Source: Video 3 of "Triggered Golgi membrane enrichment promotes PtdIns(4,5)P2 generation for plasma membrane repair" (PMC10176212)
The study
The authors puncture the large syncytial epidermal cell hyp7 of living young adult C. elegans, film the wounded membrane, and study how phosphatidylinositol lipids behave during plasma membrane repair.

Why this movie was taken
It is part of the basic description of needle wounds, with two markers filmed together in the epidermis of otherwise unperturbed transgenic worms, immobilised with levamisole. PH::GFP (green, the PH domain of PLC-δ1) reports the lipid PtdIns(4,5)P2; myr::mKate2 (red, a myristoyl signal sequence) is a plasma membrane marker. Layout: top left myr::mKate2, top right PH::GFP, bottom left merged (overlap looks yellow), bottom right a clock. Each frame is a single confocal plane, every 30 s for about 90 min. The clock (h:min:s) runs from 00:05:00 to 01:34:30, presumably counted from wounding, so no unwounded state is shown. The wound is not marked in the frames. Scale bar 10 µm.

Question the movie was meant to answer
How do the PtdIns(4,5)P2 and plasma membrane markers behave in and around the wound over time, and how do their distributions compare with each other?

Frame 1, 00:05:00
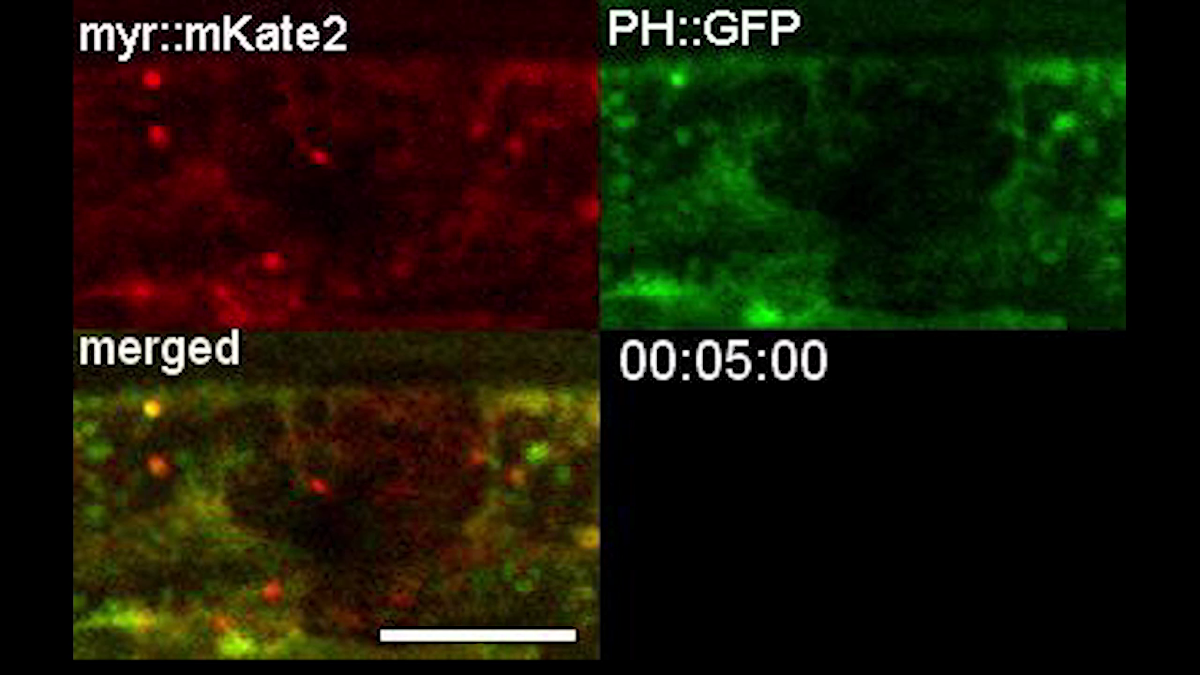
The hyp7 epidermis is a giant syncytium wrapped around most of the worm, a thin sheet of shared cytoplasm whose apical plasma membrane lies under the cuticle. With no cell borders to contain damage, a needle puncture threatens the whole syncytium, so the hole must be sealed and the membrane rebuilt locally. In hyp7, calcium rises at once after wounding and drives actin assembly, and fusion proteins later act in membrane repair (PMC7855202). PtdIns(4,5)P2, normally an inner-leaflet plasma membrane lipid, anchors actin regulators and supports exocytosis and endocytosis. Filming its sensor, PH::GFP, beside the general membrane marker myr::mKate2 tests whether the lipid follows bulk membrane or is regulated separately.

At five minutes the epidermis has a zone roughly 13 µm wide that has lost PtdIns(4,5)P2 signal. In much of it PH::GFP is at about a third of its level in neighbouring epidermis, yet myr::mKate2 keeps about three quarters, so most of the membrane seems still to be there. Lost membrane or a dent leaving focus should have dimmed both markers. Laser wounds in hyp7 also clear PtdIns(4,5)P2 signal, briefly, from an area larger than the wound (PMC7043892). Calcium-driven lipid hydrolysis is a likely cause, but nothing here reports it. Only a core about 3 µm across is dark in both markers, so that is the likelier puncture. No concentrated ring of PtdIns(4,5)P2 marks its edge yet. Bright PH::GFP puncta also dot unwounded hyp7, so many here are probably resting membrane domains; some others carry mainly myr::mKate2.

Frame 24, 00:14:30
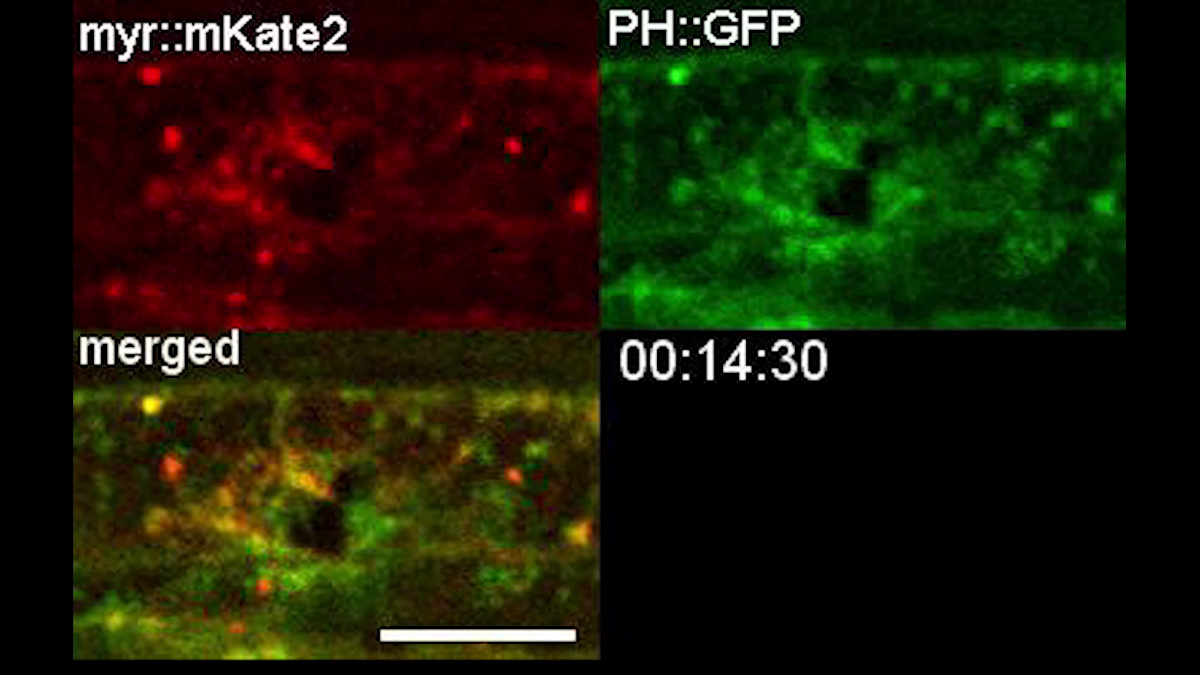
The epidermis is restoring PtdIns(4,5)P2 around the wound and has begun to concentrate it at the edge. In the cleared zone, PH::GFP climbs steadily from the first frames and nearly matches the surrounding epidermis by about 13 min, while myr::mKate2 across most of it does not rise. Inward membrane flow or a dented surface relaxing into focus should have raised both, so resynthesis of the lipid, or return of the sensor to it, fits better. The refilling leaves the dark core about 3 µm across, which barely shrinks, so the 13 µm zone was mostly disturbed surroundings rather than hole.

From about 8 min, both markers form a curved band on one flank, which breaks into patches beside the hole. PH::GFP then brightens on nearly all sides as a ragged collar, largely in one step between 14:00 and 14:30, while myr::mKate2 stays mainly on that flank. The abruptness suggests a small focus shift contributed, but refocusing or membrane recruitment alone would probably raise both markers together. Local PtdIns(4,5)P2 production or retention is therefore plausible, perhaps preparing the edge for actin assembly and vesicle fusion, neither of which is labelled here.

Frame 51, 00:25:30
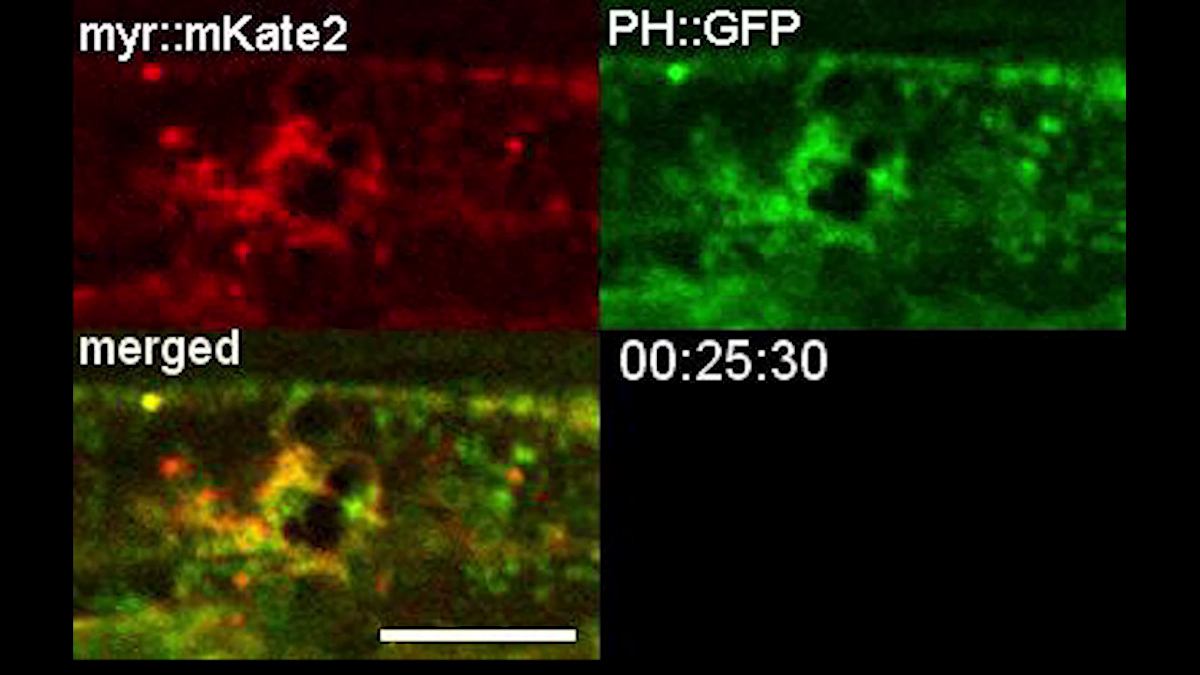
The epidermis is now gathering general membrane around the wound as well as PtdIns(4,5)P2. Myr::mKate2, earlier mostly on one flank, appears on the opposite side by about 20 min and strengthens below the hole by 23 to 25 min, making a broken ring. It therefore follows the PH::GFP collar by several minutes, which fits early lipid enrichment and then vesicle delivery or inward membrane flow, although a small focus shift could contribute. The match is incomplete: PH::GFP is strongest in patches close to the hole, while a thin myr::mKate2 arc lies farther out on one side.

The roughly 3 µm core stays open in this plane, so membrane is collecting without visible closure. A smaller dark spot beside it and a round one toward the body edge also gain outlines, perhaps swollen vacuoles or membrane folds. Small PH::GFP puncta and ringlets become clearer farther from the wound. Similar puncta dot the unwounded epidermis, so these may be resting PtdIns(4,5)P2 domains reappearing rather than endocytic vesicles formed in response to injury.

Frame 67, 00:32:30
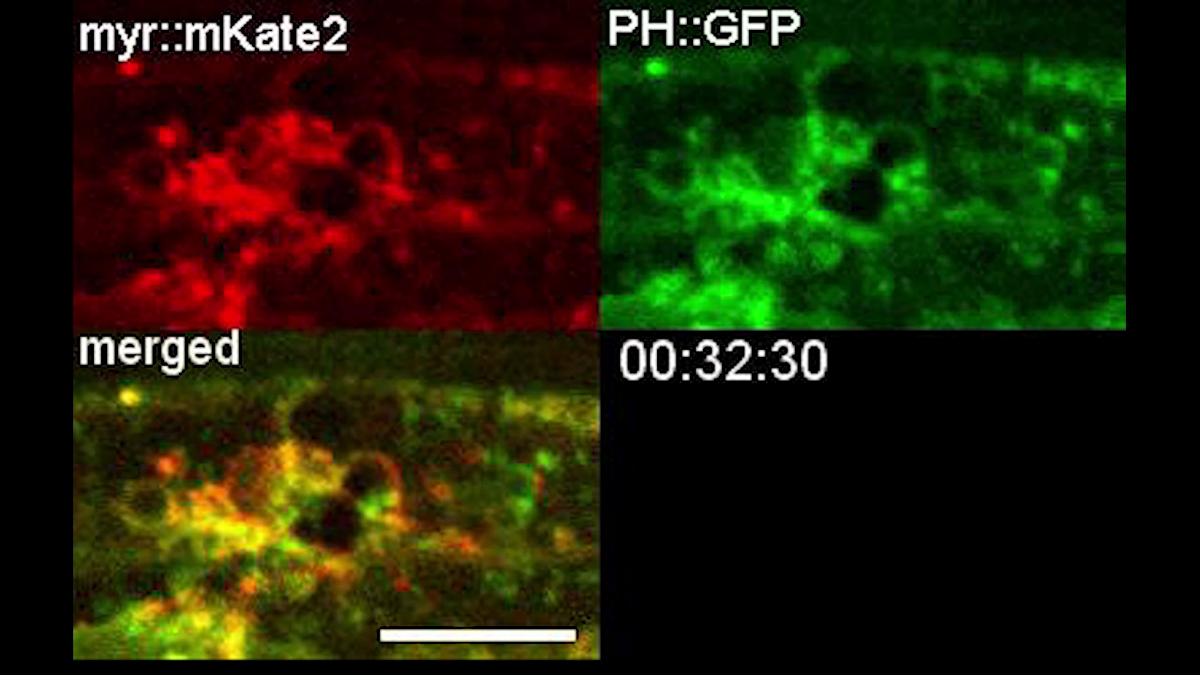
The epidermis keeps building membrane around the wound, but as an uneven, compartmented mass rather than a closing rim. Much of the new detail arrives in one step between 26:00 and 26:30, when the patches on the leading flank resolve into a mesh reaching several micrometres from the hole and the outline of a separate ring appears beyond it. So sudden a change probably means the tissue moved or a new plane came into focus. Both markers also brighten over several minutes, most on this flank, which fits real accumulation. Membrane farther toward the body interior brightens in both as well, in a jump by 27:30, so that gain is less certain. The roughly 3 µm core changes shape slightly but stays open in this plane.

Rounded, dark-centred compartments become clearer in and beside the mesh, and small PH::GFP ringlets appear below the hole by 32:30. They could be swollen endosomes or vacuoles, macropinosome-like uptake, or membrane folds cut in cross-section. The thin myr::mKate2 arc I placed outside the wound now looks like the wall of the smaller compartment beside it. That wall carries relatively little PH::GFP, while the patch where it meets the hole is rich in it, so PtdIns(4,5)P2 still varies between neighbouring membranes.

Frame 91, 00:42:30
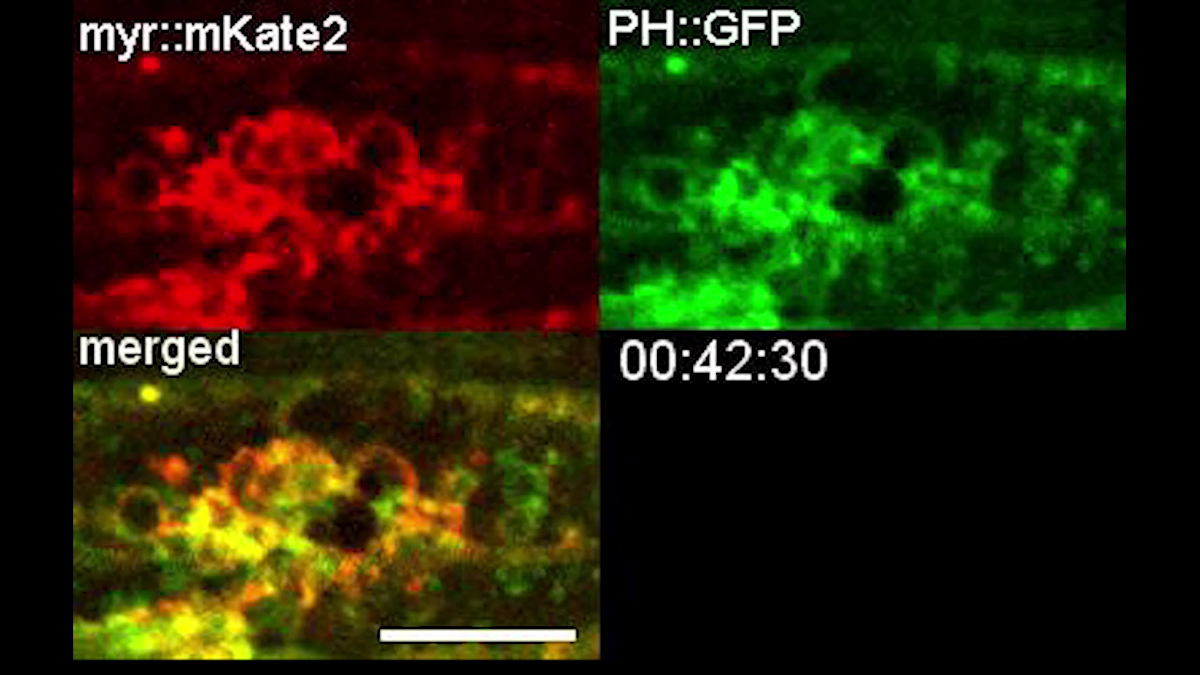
The epidermis is now organising the membrane around the wound into walled compartments, and it is spreading to the flank that lagged. Within a few minutes, a patch beside the hole resolves into a rounded compartment about 5 µm across. Myr::mKate2 marks its curved outer wall, while PH::GFP fills a formerly dim area with finer mesh inside. On the leading flank, small loops carrying both markers sharpen around 37 to 39 min, then crowd into a honeycomb. On the opposite flank, a small ring by about 35 min gives way to a mesh reaching roughly 4 µm from the hole, richer in myr::mKate2 at its outer end.

Persistent walls favour real vacuoles or folded membrane over chance clustering of puncta, probably built by vesicle fusion or membrane infolding, though one plane cannot separate these. Overlap is now broad, but PtdIns(4,5)P2 remains patchy, including the enriched spot between the hole and its smaller neighbour. The core still stays open in this plane.

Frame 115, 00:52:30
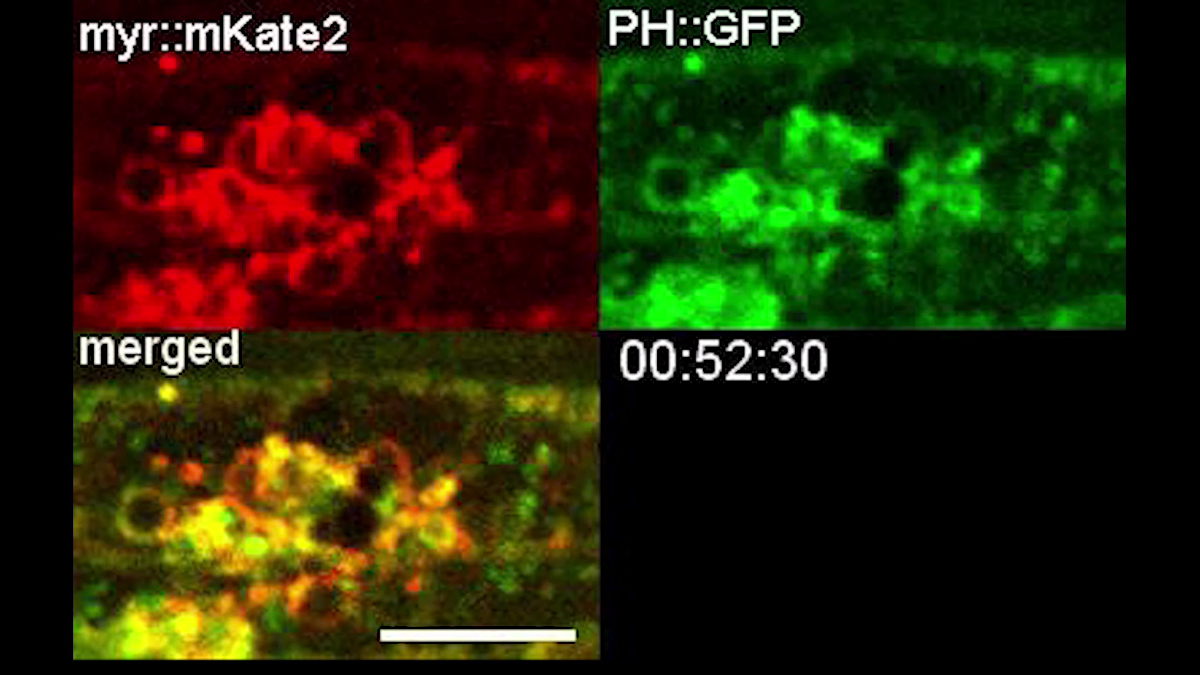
The epidermis is now remodelling the membrane it has gathered rather than adding much more, and neighbouring compartments differ in lipid identity. Below the hole, scattered myr::mKate2 patches line up by about 49 min, and by 52:30 some form a ring about 3 µm across with little PH::GFP. Such a ring could be a vacuole built by vesicle fusion, or a membrane fold rotating into this plane. Low PtdIns(4,5)P2 would suit internalised membrane, since endosomes are known to lose this lipid as they mature.

Other compartments keep it: a separate ring out on the leading flank carries both markers, and the opposite mesh tightens into loops and arms richer in PH::GFP. In the 5 µm compartment, PH::GFP condenses after about 49 min into bright patches, leaving the outer wall mainly myr::mKate2. A small lumen that opens in the honeycomb by 47:30 has become less distinct by 52:30, so some compartments are short-lived or move out of plane. The core remains about 3 µm wide.

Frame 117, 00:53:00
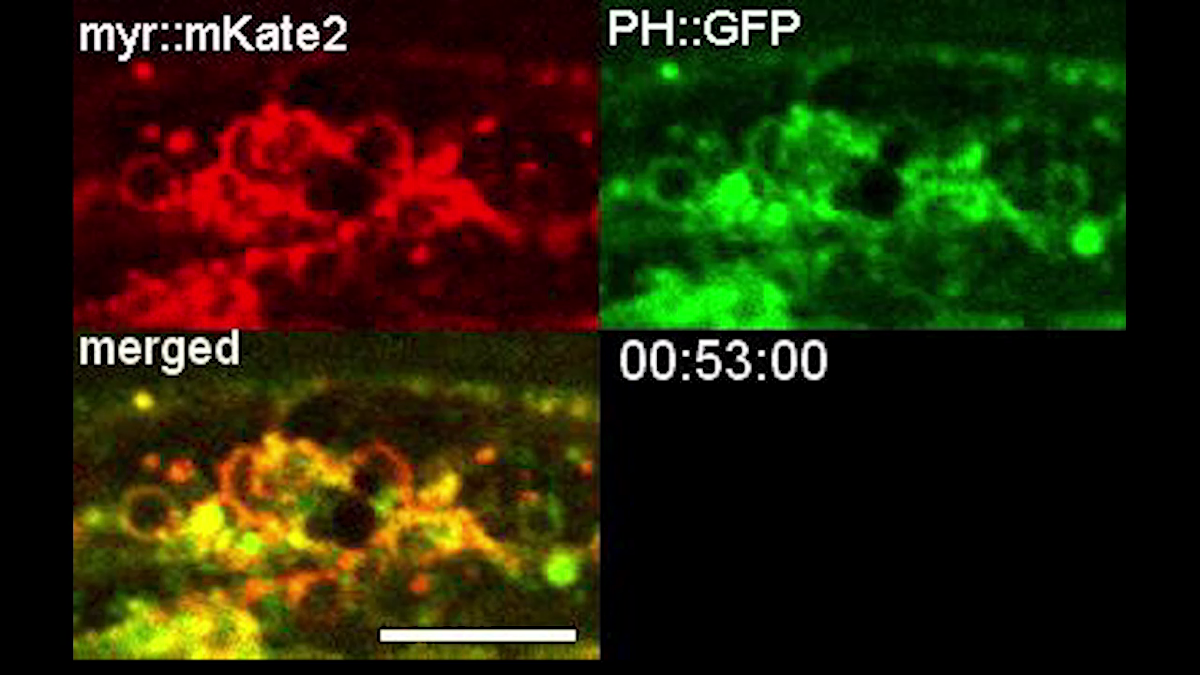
The wounded epidermis has probably changed little in these 30 s; more likely the worm or focus shifted slightly, so the confocal plane now cuts the same repair membrane at a different depth. Widely separated structures change in one step: the mesh opposite the leading flank gains a tapering arm carrying both markers, while beyond it a bright PH::GFP body about 1.5 µm across and a thin, PH::GFP-rich ringlet appear. Vesicle movement could explain one of these, but hardly all together.

The shift gives some sense of depth. The core, the walls of its smaller neighbour and the 5 µm compartment, and the separate ring on the leading flank all persist, so they probably extend through some thickness, as vacuoles or deep folds would. The 5 µm wall now shows faint PH::GFP, so it is not devoid of PtdIns(4,5)P2. The myr::mKate2 ring below the hole loses its lower wall, leaving a band, which makes its identity as a closed vacuole less certain.

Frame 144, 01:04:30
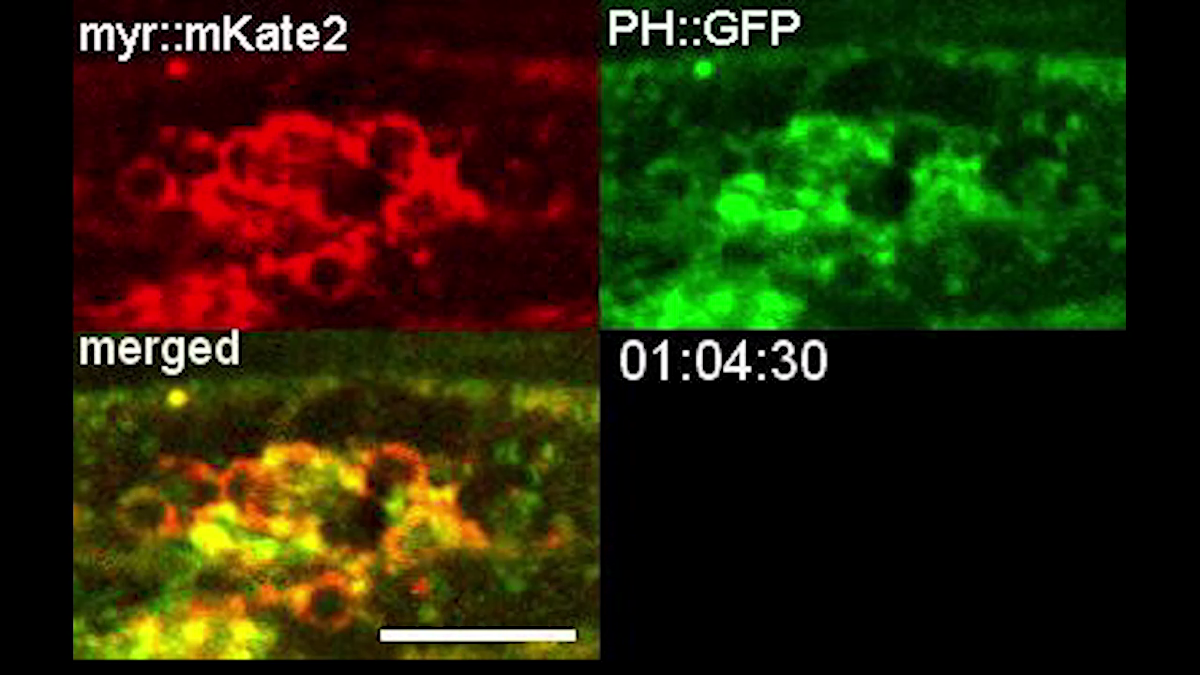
The epidermis holds a large stock of gathered membrane, but individual compartments keep forming and changing. Below the hole, the myr::mKate2 band closes again into a ring within about a minute and keeps a clear lumen to 64:30, about 3 µm across and relatively poor in PH::GFP. My doubt after the step at 53 min was therefore too strong: this is probably a vacuole, or a deep fold, with less PtdIns(4,5)P2 than its neighbours. The distal PH::GFP body fades by 55 min and the tapering arm shortens, as a brief shift would predict.

On the leading flank, the separate ring's PH::GFP drops by about a fifth within a minute of that shift and then holds steady, so a change of plane explains it better than lipid turnover. Nearby, a lumen beside the PH::GFP-rich patches is clear from about 55 to 61 min and gone by 62:30, while the 5 µm compartment becomes more filled with membrane. From about 60 min a haze of both markers, clearest in PH::GFP, starts to enter the core from that side, blurring its edge, though the core does not clearly close.

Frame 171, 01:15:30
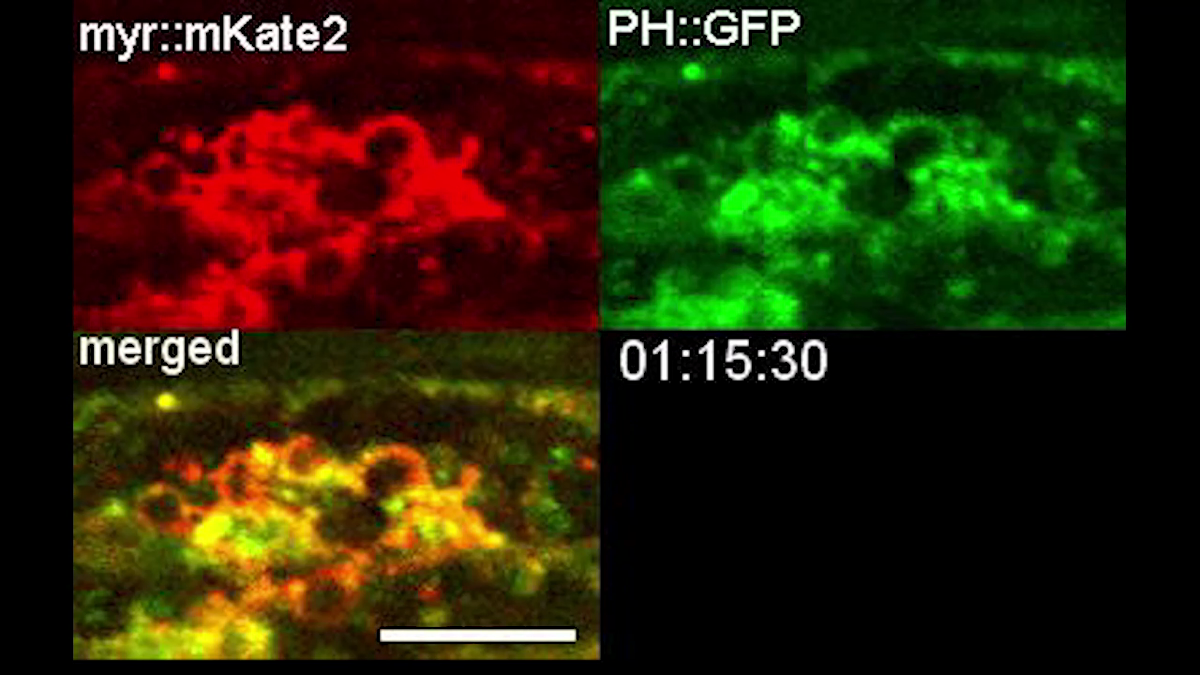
The epidermis mostly maintains its repair membrane, but the core is slowly hazing over. Its outline stays rounded and about 3 µm across, so the edge is not moving inward. Inside it, however, PH::GFP signal nearly doubles from 64:30 and myr::mKate2 rises by about two fifths, and the haze that began on the leading flank now spreads across the whole core. It could be membrane forming over or beneath the hole, as sealing would require, or out-of-focus light from the thickening mass; the lumens of nearby compartments also brightened in the previous 20 min, so one plane cannot decide.

At the outer edge of the 5 µm compartment, a small loop emerges by about 68 min and remains as a ring roughly 2 µm across carrying both markers. Its persistence suggests a vacuole or fold, newly formed or newly in plane, that retains PtdIns(4,5)P2. The smaller compartment beside the core gains a stronger PH::GFP outline, though myr::mKate2 still dominates its wall. The ring below the hole, relatively poor in PtdIns(4,5)P2, lasts too, but is less distinct by 75:30. Distant structures shift together in the last 30 s, so slight worm movement probably explains that change.

